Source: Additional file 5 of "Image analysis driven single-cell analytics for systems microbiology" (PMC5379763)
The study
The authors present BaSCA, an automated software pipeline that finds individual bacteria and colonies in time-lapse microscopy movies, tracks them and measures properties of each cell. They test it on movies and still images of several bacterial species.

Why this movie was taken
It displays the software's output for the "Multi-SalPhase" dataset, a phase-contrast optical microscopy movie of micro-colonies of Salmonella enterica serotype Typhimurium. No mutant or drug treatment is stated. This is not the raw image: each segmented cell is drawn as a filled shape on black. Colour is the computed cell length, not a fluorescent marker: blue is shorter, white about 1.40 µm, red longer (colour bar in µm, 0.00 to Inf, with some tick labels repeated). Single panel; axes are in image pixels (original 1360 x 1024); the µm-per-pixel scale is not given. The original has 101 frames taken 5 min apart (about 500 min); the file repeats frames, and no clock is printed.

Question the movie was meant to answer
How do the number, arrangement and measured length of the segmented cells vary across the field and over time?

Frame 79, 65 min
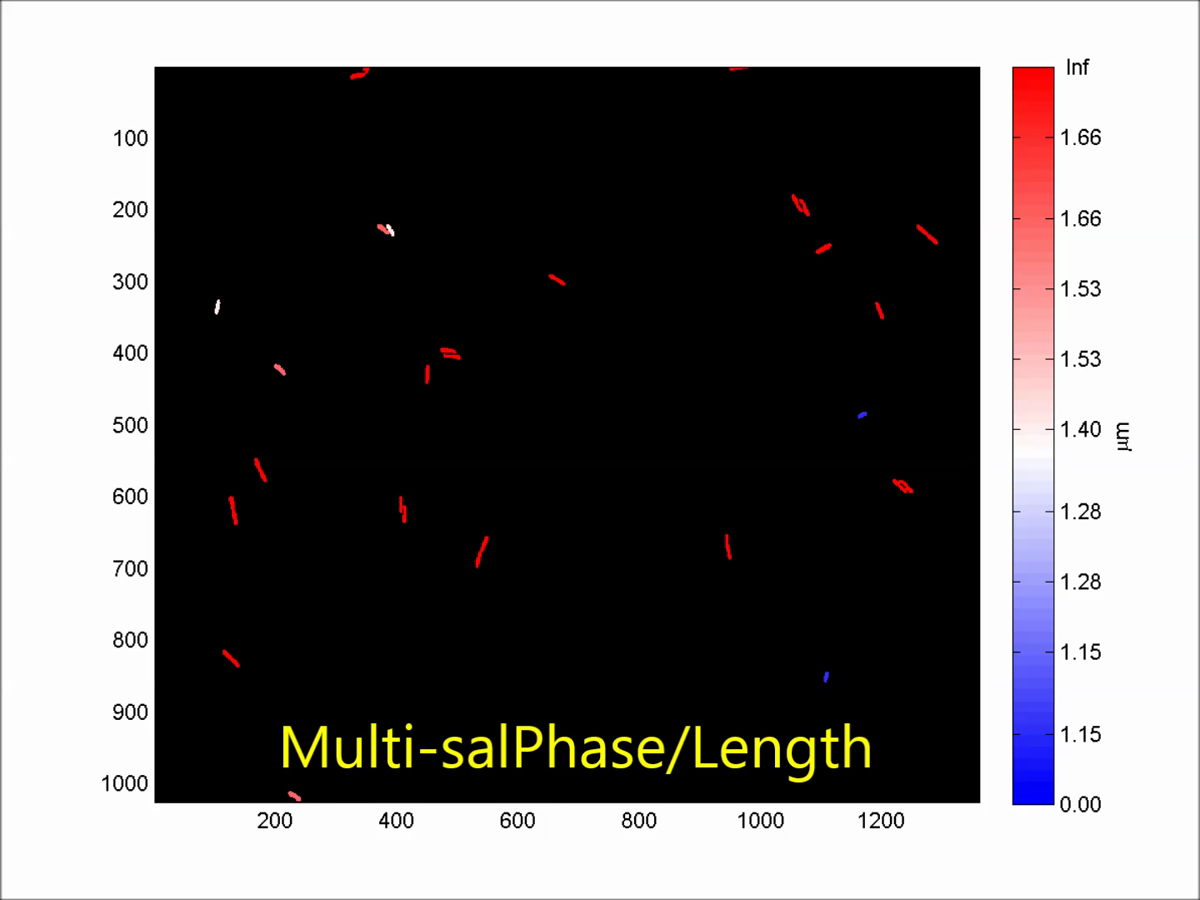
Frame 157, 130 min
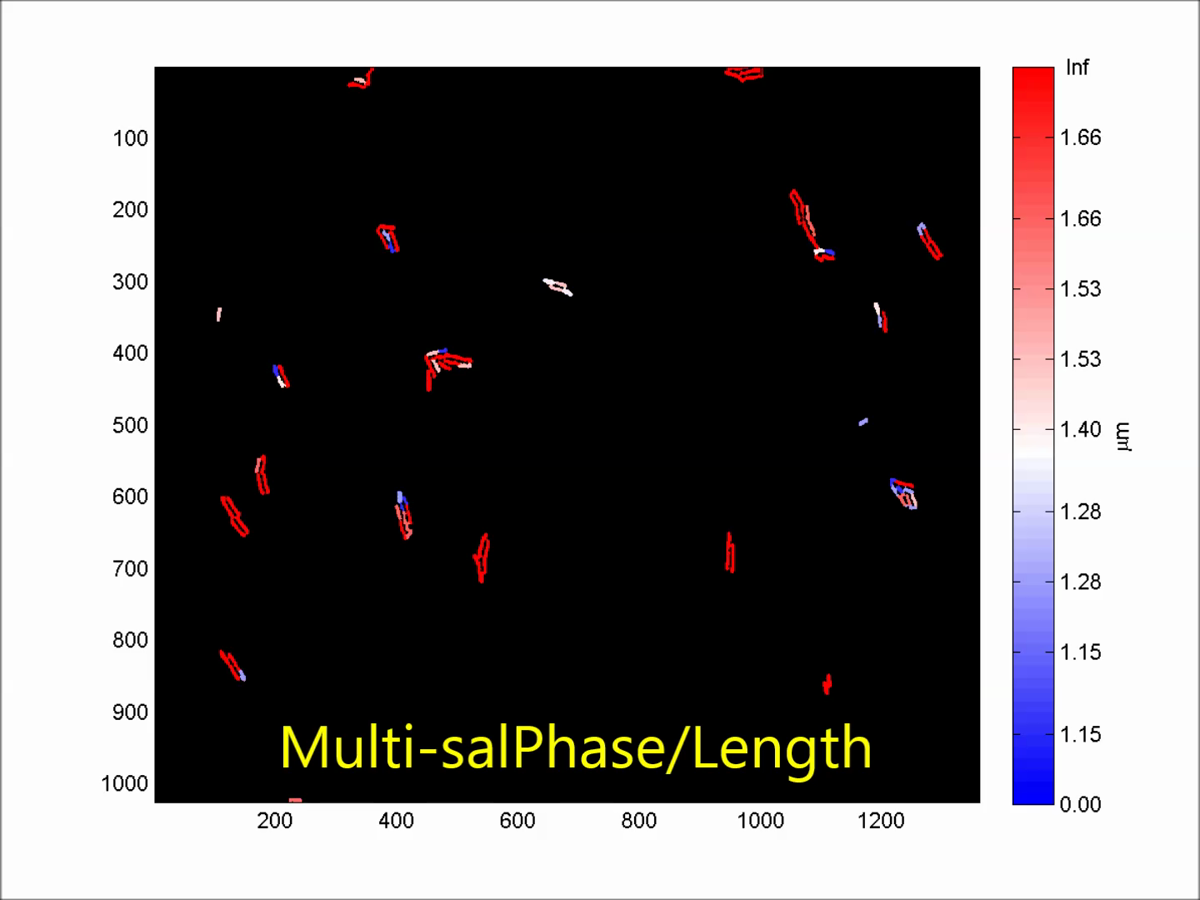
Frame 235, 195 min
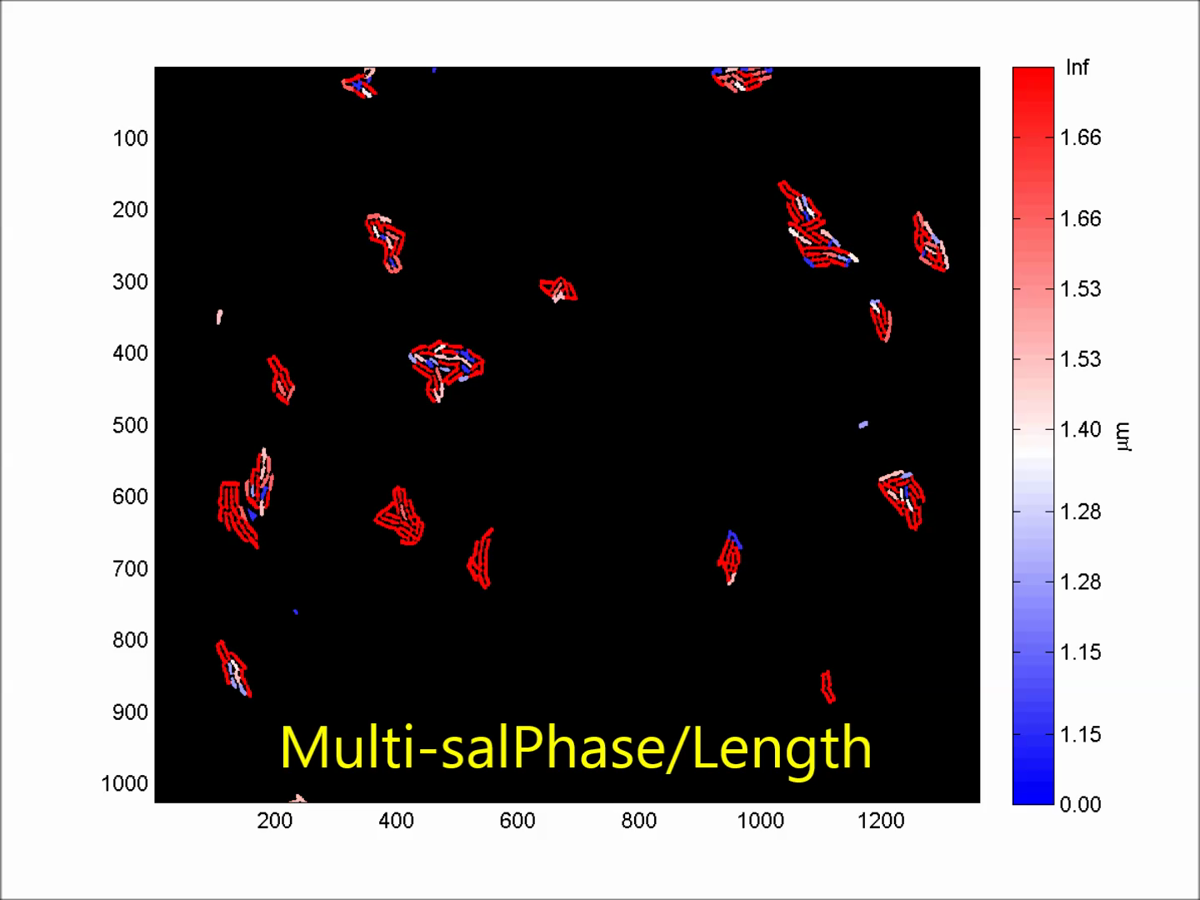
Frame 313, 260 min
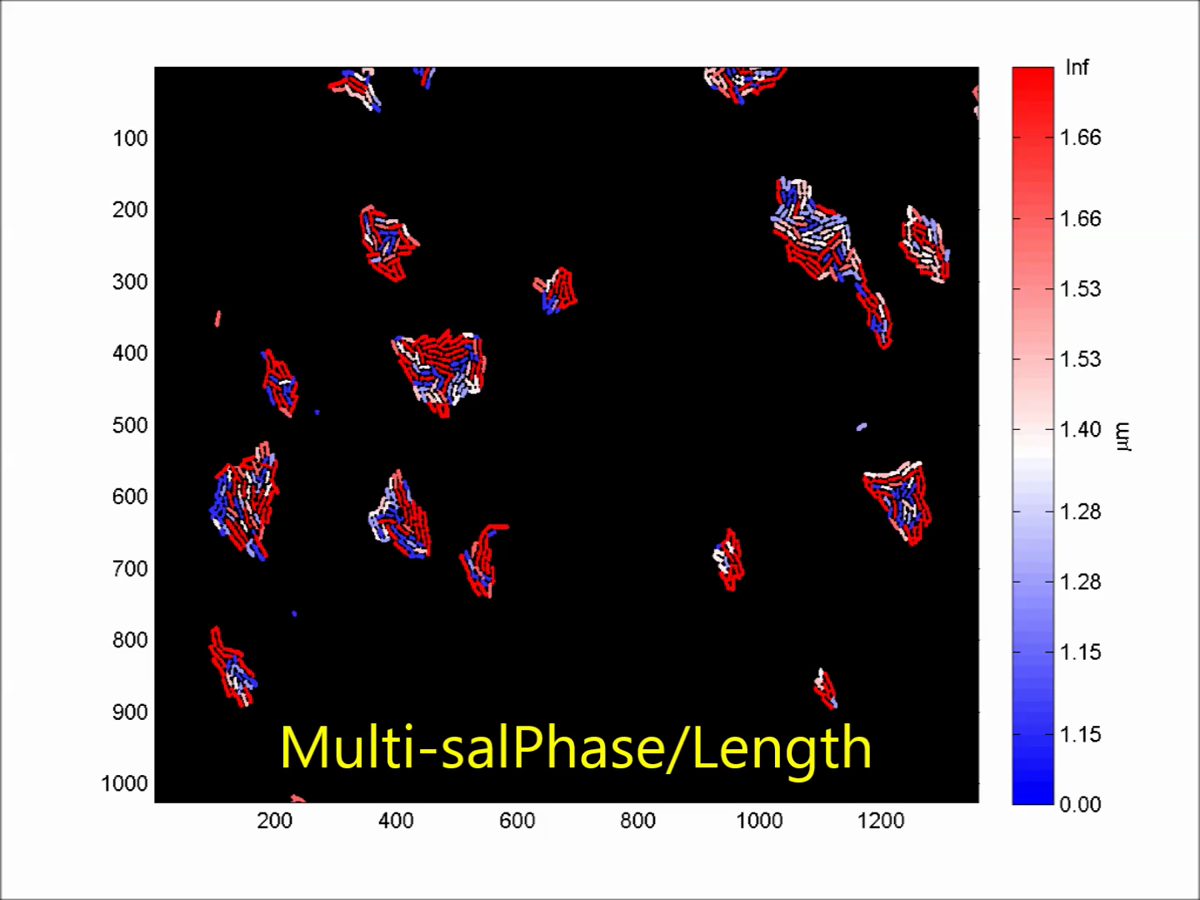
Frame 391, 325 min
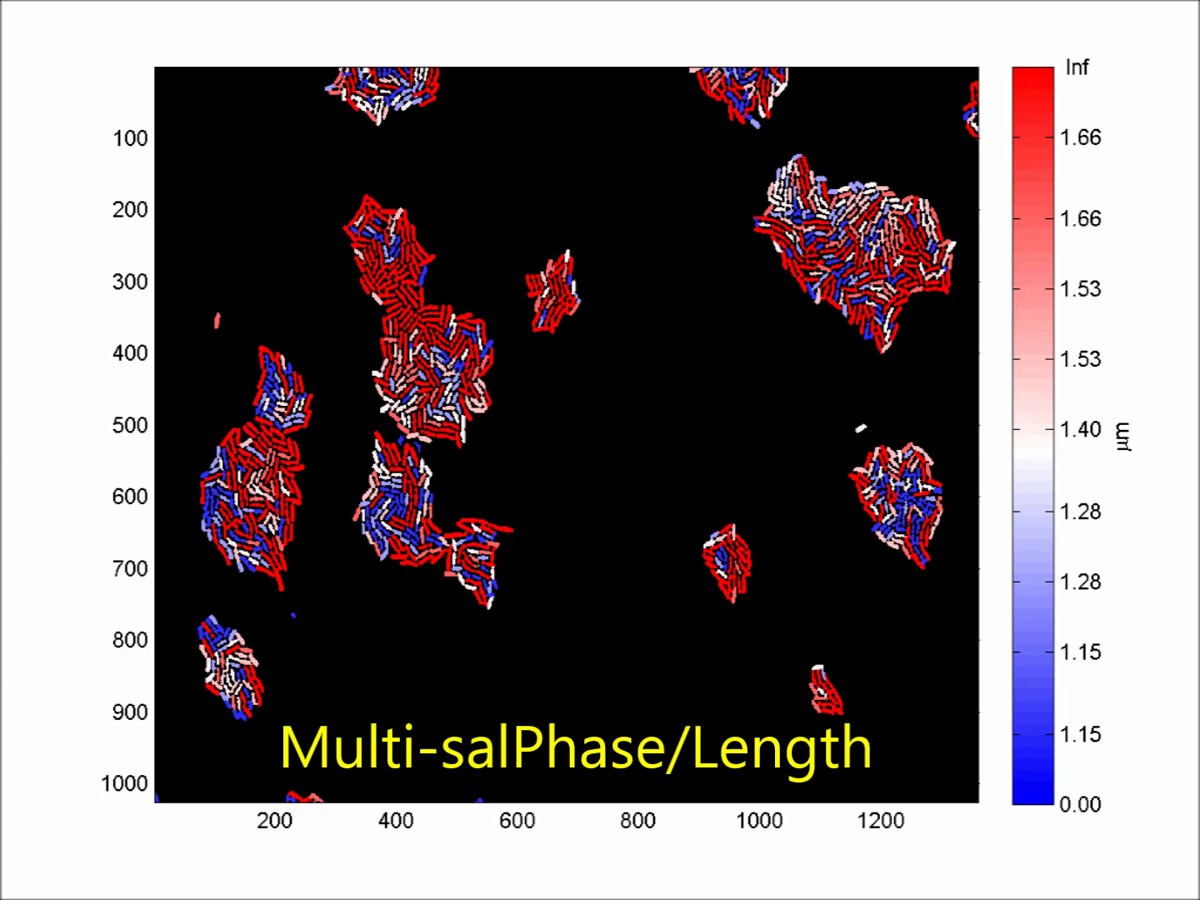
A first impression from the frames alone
Brief field-wide elongation stall while division continues. Seen: covered area gained only about 12% from about 205 to 230 min, when nearly 50% was expected. Colonies of every size paused, and short rods rose from under a tenth to over a fifth of cell area. Growth then resumed with a longer doubling time (about 55 min, against 42 to 44 before). The lone non-dividing rod kept about the same length class from 200 to 242 min, which argues against a focus or threshold change that shortened every outline. Inference: a shared disturbance slowed envelope growth while septation already committed went on. Temperature, osmolarity, oxygen and medium are all possible, and the background mentions none.

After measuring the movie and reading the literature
Salmonella microcolonies pause growth together but keep dividing
In two of two independent movies, nearly all measurable Salmonella colonies in view (11 of 13 and 3 of 3) almost stopped enlarging together for about 20-25 minutes while cells went on dividing into shorter ones, and then growth resumed; the cause is untested.

What cannot be tested comes first: no oxygen, nutrient, temperature or acquisition log accompanies these movies, so the cause is inference.

The pause itself is real. In the overlay, colony area grew about 8% per 5 min, fell to 0.3-3.7% between 210 and 230 min, and returned to about 6.7%. Eleven of 13 sizeable colonies slowed together. One edge-cut colony appeared to keep growing and one that rearranged abruptly appeared to shrink. The raw phase movie shows the slowdown by eye and with a closed mask, and frame-to-frame change dips at those frames. A cruder raw mask gave inconsistent single-colony values. Two of two non-growing rods kept length, width and contrast, against a focus or threshold change.

Division went on. Enlarged raw frames show septa and parting sisters, and the short-cell share of area rose from 0.12 to 0.29, then stayed mostly near 0.2 or above. I could not obtain a division rate in this movie, because the automatic count was too noisy.

The important addition is a repeat. SalPhase, an independent experiment, pauses at 360-375 min: 3 of 3 colonies fall from about 7% to about 2% per frame and then recover. Object count climbs from 160 to 210 at its earlier pace, and the short-cell share rises from 0.065 to 0.28. That argues against irregular frame timing.

The pauses are 150 minutes apart but occur at similar covered area, about 41,800 and 31,200 pixels. When Multi-SalPhase paused, SalPhase had about a tenth of that and grew normally. With agar under a wax-sealed coverslip, as a review describes for the cited imaging work, I favour depletion of something shared, at 55%. Oxygen is one candidate. Two events cannot establish a density trigger, and SalPhase hardly slowed afterwards, which a lasting loss of oxygen does not obviously predict. A repeated outside disturbance remains possible.

The source passages and the three figures I opened (9, 10, 13) do not report the pause. Figs 12 and 14-17, on SalPhase attributes, were not opened as images. A later paper by the group analysed this movie and read smaller, slower cells as approach to stationary phase. Growth arrest on losing a nutrient is well known. I therefore class this as a new case of a known kind; pooled single-cell statistics from these movies may mix states before and after it.

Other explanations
1. External disturbance such as temperature, osmotic or drying event (first reader's view). For: synchronous, quick recovery; no log exists to exclude it. Against: it would have to hit 2 of 2 movies with similar course, 150 min apart; focus, contrast and drift are undisturbed. 27%.

2. Frames taken closer together than 5 min. For: it would lower area growth everywhere. Against: in SalPhase object count keeps its pace while area slows. In Multi-SalPhase the evidence is visible division and the short-cell rise only, since the count is too noisy. 4%.

3. Segmentation, threshold or focus artefact. For: my first raw mask was erratic per colony. Against: seen by eye in raw images and with other masks; 2 of 2 reference rods unchanged. 3%.

4. Growth into a third dimension, hiding mass. For: the source authors place this after about generation 8, near the SalPhase pause. Against: small colonies pause with large ones and area growth resumes. Mass was not measured. 4%.

5. Fixed internal clock. Against: 150 min apart; plating times unknown. 4%.

Other: 3%.

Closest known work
Nearest for the same data: PMC8557071 (opened, checks, passages). Same authors analyse this 101-frame movie (frames 1-78, 12 colonies). Same: cells get smaller and grow more slowly with generation, multimodal rates, two non-growing cells. Differs: read as approach to stationary phase; no synchronous pause and recovery in the passages I read. Its figures and supplement were not seen.

Nearest for the biology: PMC3640066 (opened). E. coli microcolonies in an imposed glucose-to-lactose switch: growth arrest and recovery, with lags averaging over 100 min and variable between cells. Differs: imposed shift, another species; here nothing is known to be imposed and colonies recover together in about 25 min.

PMC4625091 (opened): review of the sealed agar-slide set-up; no pause in the passages read.

Abstracts only: PMC10163005 (theory of growth-division decoupling in changing nutrients), PMC9884231 (growth lag after downshift), PMC3073907 (falling oxygen in sealed pads).

From memory, unchecked: 1958 Salmonella shift-down work, in which division outlasts mass growth.

Left as new: the unremarked, repeated pause in these two movies and its rough match in covered area.

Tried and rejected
- Dark-pixel colony area on raw frames: erratic, with some colonies apparently still growing in the pause; replaced by filled overlay area and a closed mask at several settings. The closed mask is also noisy after k52.
- Automatic cell count in raw Multi-SalPhase: too noisy for a rate. The same idea was smooth in SalPhase, but it counts separated dark objects, not verified cells.
- Repeated frames, focus change, drift and threshold change: tested, not supported. Closely spaced frames: argued against mainly from SalPhase.
- Fixed-time trigger: against, from SalPhase at 205-230 min.
- Searches for ref. 13 and for an oxygen-linked pause found no matching report; the search covers titles and abstracts only.

